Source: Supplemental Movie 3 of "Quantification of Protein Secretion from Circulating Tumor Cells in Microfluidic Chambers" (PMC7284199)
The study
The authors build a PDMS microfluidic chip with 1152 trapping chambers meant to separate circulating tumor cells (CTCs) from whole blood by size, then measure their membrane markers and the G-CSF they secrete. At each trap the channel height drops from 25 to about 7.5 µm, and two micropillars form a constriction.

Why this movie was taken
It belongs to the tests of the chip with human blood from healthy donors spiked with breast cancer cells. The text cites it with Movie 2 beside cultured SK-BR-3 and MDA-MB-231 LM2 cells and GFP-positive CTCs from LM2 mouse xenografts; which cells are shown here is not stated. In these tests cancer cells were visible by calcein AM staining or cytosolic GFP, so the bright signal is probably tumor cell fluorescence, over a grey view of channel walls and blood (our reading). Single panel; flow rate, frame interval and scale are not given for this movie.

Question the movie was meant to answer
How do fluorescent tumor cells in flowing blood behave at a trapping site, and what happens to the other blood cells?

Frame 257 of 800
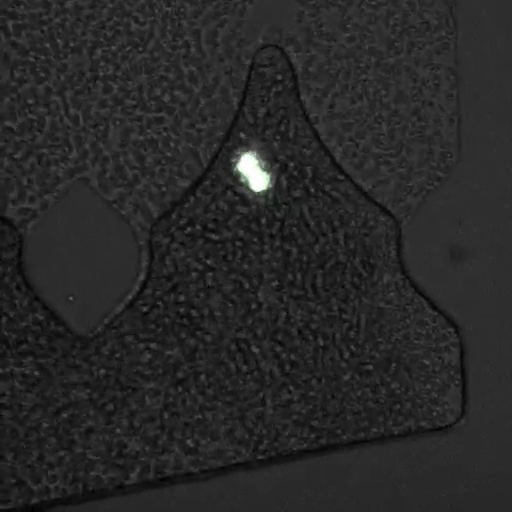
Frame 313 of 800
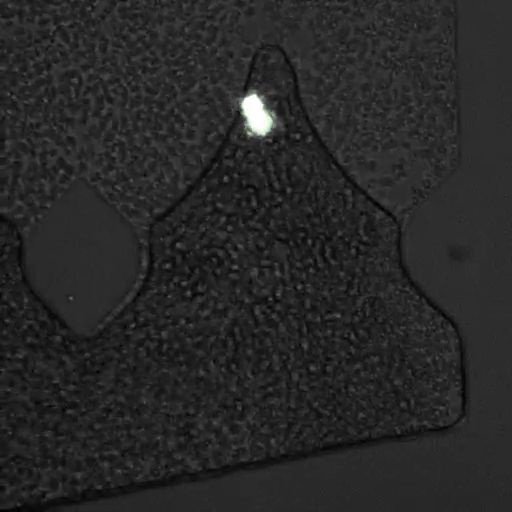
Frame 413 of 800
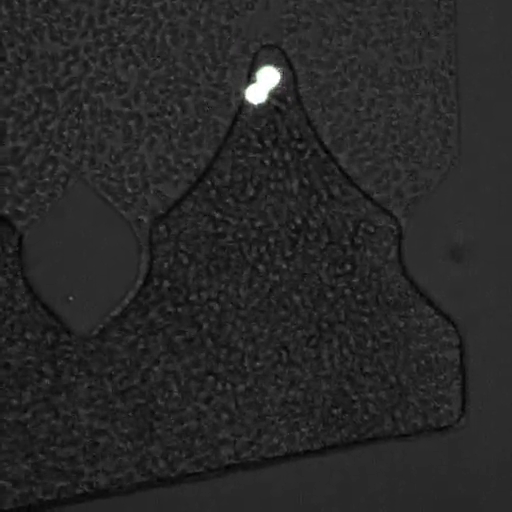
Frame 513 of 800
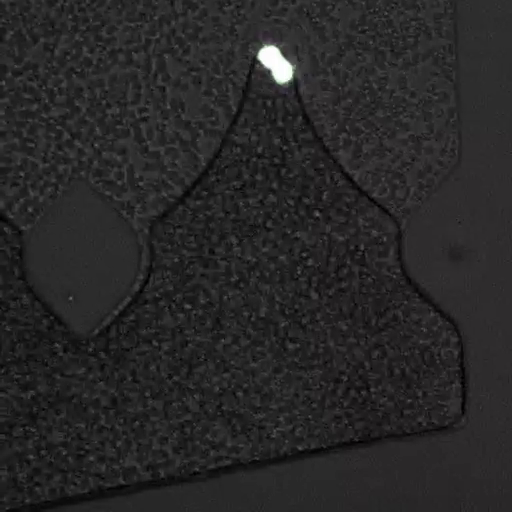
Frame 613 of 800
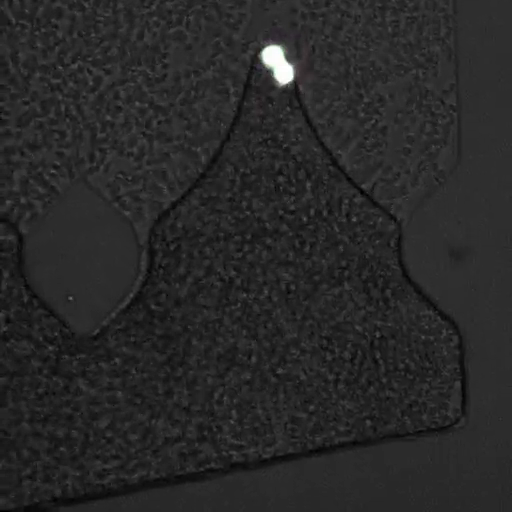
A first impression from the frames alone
The doublet is captured by flipping end over end: the trailing tumor cell becomes the front cell in the trap. Seen: the lobe nearer the pillar leads until it meets the pillar-side edge (about frames 297-320). It then stays nearly fixed while the other lobe sweeps across the neck (343-413) and enters the tip first (434-479). Between 479 and 502 the rear lobe, formerly the leader, swings to the opposite wall. The two cells therefore exchange places, with roughly 190 degrees of turning in one sense. Inference: one cell acts as a temporary hinge and flow torque does the rest, so the orientation of a captured cluster depends on which wall it touches first, and the junction carries a bending and pulling load before seating. The background describes only retention by size, not a hinge-and-flip route.

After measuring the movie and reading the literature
Tumor cell pair flips over before lodging
In the one capture filmed, a joined pair of tumor-cell bodies drifting into a blood-filled trap catches on a side wall with its front end, swings round while the blood keeps flowing, and lodges back to front.

A two-lobed fluorescent body drifts up a funnel-shaped pocket of flowing blood and lodges in its tip. The first reader said that it seats the opposite way round from how it arrived. For this single event (1 of 1, in one movie) the pixels agree.

What could not be tested comes first. No second capture is on film: Movie 1 is a simulation and Movie 2 begins after trapping. Any rule linking wall to final order, and the physical cause, are therefore untested.

Both lobes were followed in every kept frame. The largest step is 3.5 px, whereas a label swap needs 16.8 px, and the lobes stay 18.4-20.9 px apart, so the exchange is not an illusion of depth. While drifting, the pair turns 52° one way until lobe A points up the funnel. As A reaches the pillar-side wall at frames 301-305, the turning reverses. A slides while the first 55° take place, then stays put (1.8 px over 343-413) as B crosses 21 px of the neck. B enters the tip first, and at 479-501 A swings to the opposite wall. The turn peaks at 203° and settles at 193°.

Blood moves forward throughout. In the empty neck it flows past A's later resting place at about 0.6-1.8 px per kept frame, so a body standing still there must be held. I infer contact plus drag, about 75%. Three results temper this. Shear near the wall of the empty neck would turn a pair in the same sense. Early in the turn, blood just below was faster on the pinned side. And the hinge is fixed for only part of the turn. Shear with contact as a mere brake remains a serious rival (20%).

A load on the junction leaves no visible mark; the waist is slightly wider during the turn. Whether this is two cells or one late in division is open, as no nuclei are labelled and division was seen on this chip.

The paper reports capture by size and counts by cluster number, but its text and the figures I viewed (1, 2, 4, 5, S8, S12, S14) say nothing of orientation. The nearest result opened is colloids anchored at their downstream end, which turn through an obtuse angle in flow (PMC10620997); pillars built to rotate tumor clusters are also known (PMC5446400). What is left is one well-resolved case in a tumor-cell trap: real, mechanically ordinary, a new case of a known kind.

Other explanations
1. Wall shear turns the pair, with contact only a brake: about 20%. For: measured shear near the wall has the right sense and A slides early. Against: shear alone should carry A forward, yet A stays still in 343-413. Both probably contribute to the first 55°.
2. Lobes crossing in depth or label swap: rejected, about 1%.
3. Pump reversal or pause: rejected, about 1%.
Questions separate from the kinematics: what holds A (height step, adhesion, a wedged blood cell) is untested. Two cells or one cell late in division is unsettled: lobes are equal, there is no nuclear label here, and Figure S8 reports division on the chip; about 15% for one dividing cell.

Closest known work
Nearest: PMC10620997 (opened, passages). Prolate colloids stuck at one end turn in plane under flow; with the rear (downstream) end anchored they turn through an obtuse angle of 90-180°. Same: downstream end held, free upstream end carried past it. Differs: adhesive anchor on a flat floor, micron-size rigid particles, no trap, no second pivot.
PMC5446400 (opened, passages): asymmetric pillars built to rotate tumor clusters in plane. Differs: sorting by displacement; no hinge or order reversal in the passages read.
PMC6394751 (opened, passages): unequal dumbbells reorient in shallow channels without wall contact.
PMC13197843 (opened, passages): tumor doublets pass or dissociate at capillary bifurcations; no flip in the passages read.
PMC4490017 and PMC4983862, recalled as leads, could not be opened.
Left as new: one filmed case of a tumor doublet reversing order as it seats in a size trap.

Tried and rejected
Rejected by measurement: lobe crossing, label swap, drift, repeated frames, flow reversal. Junction stretch: none found; weak negative because saturation and bloom hide small changes. Sense of turning as proof of a hinge: dropped, because shear in the empty neck predicts the same sense. Second case: Movie 2 shows the object already trapped in frame 1 and gone by frame 22, with no arrival. Ten searches found no report of doublet reversal in a trap, in an open-access index only.

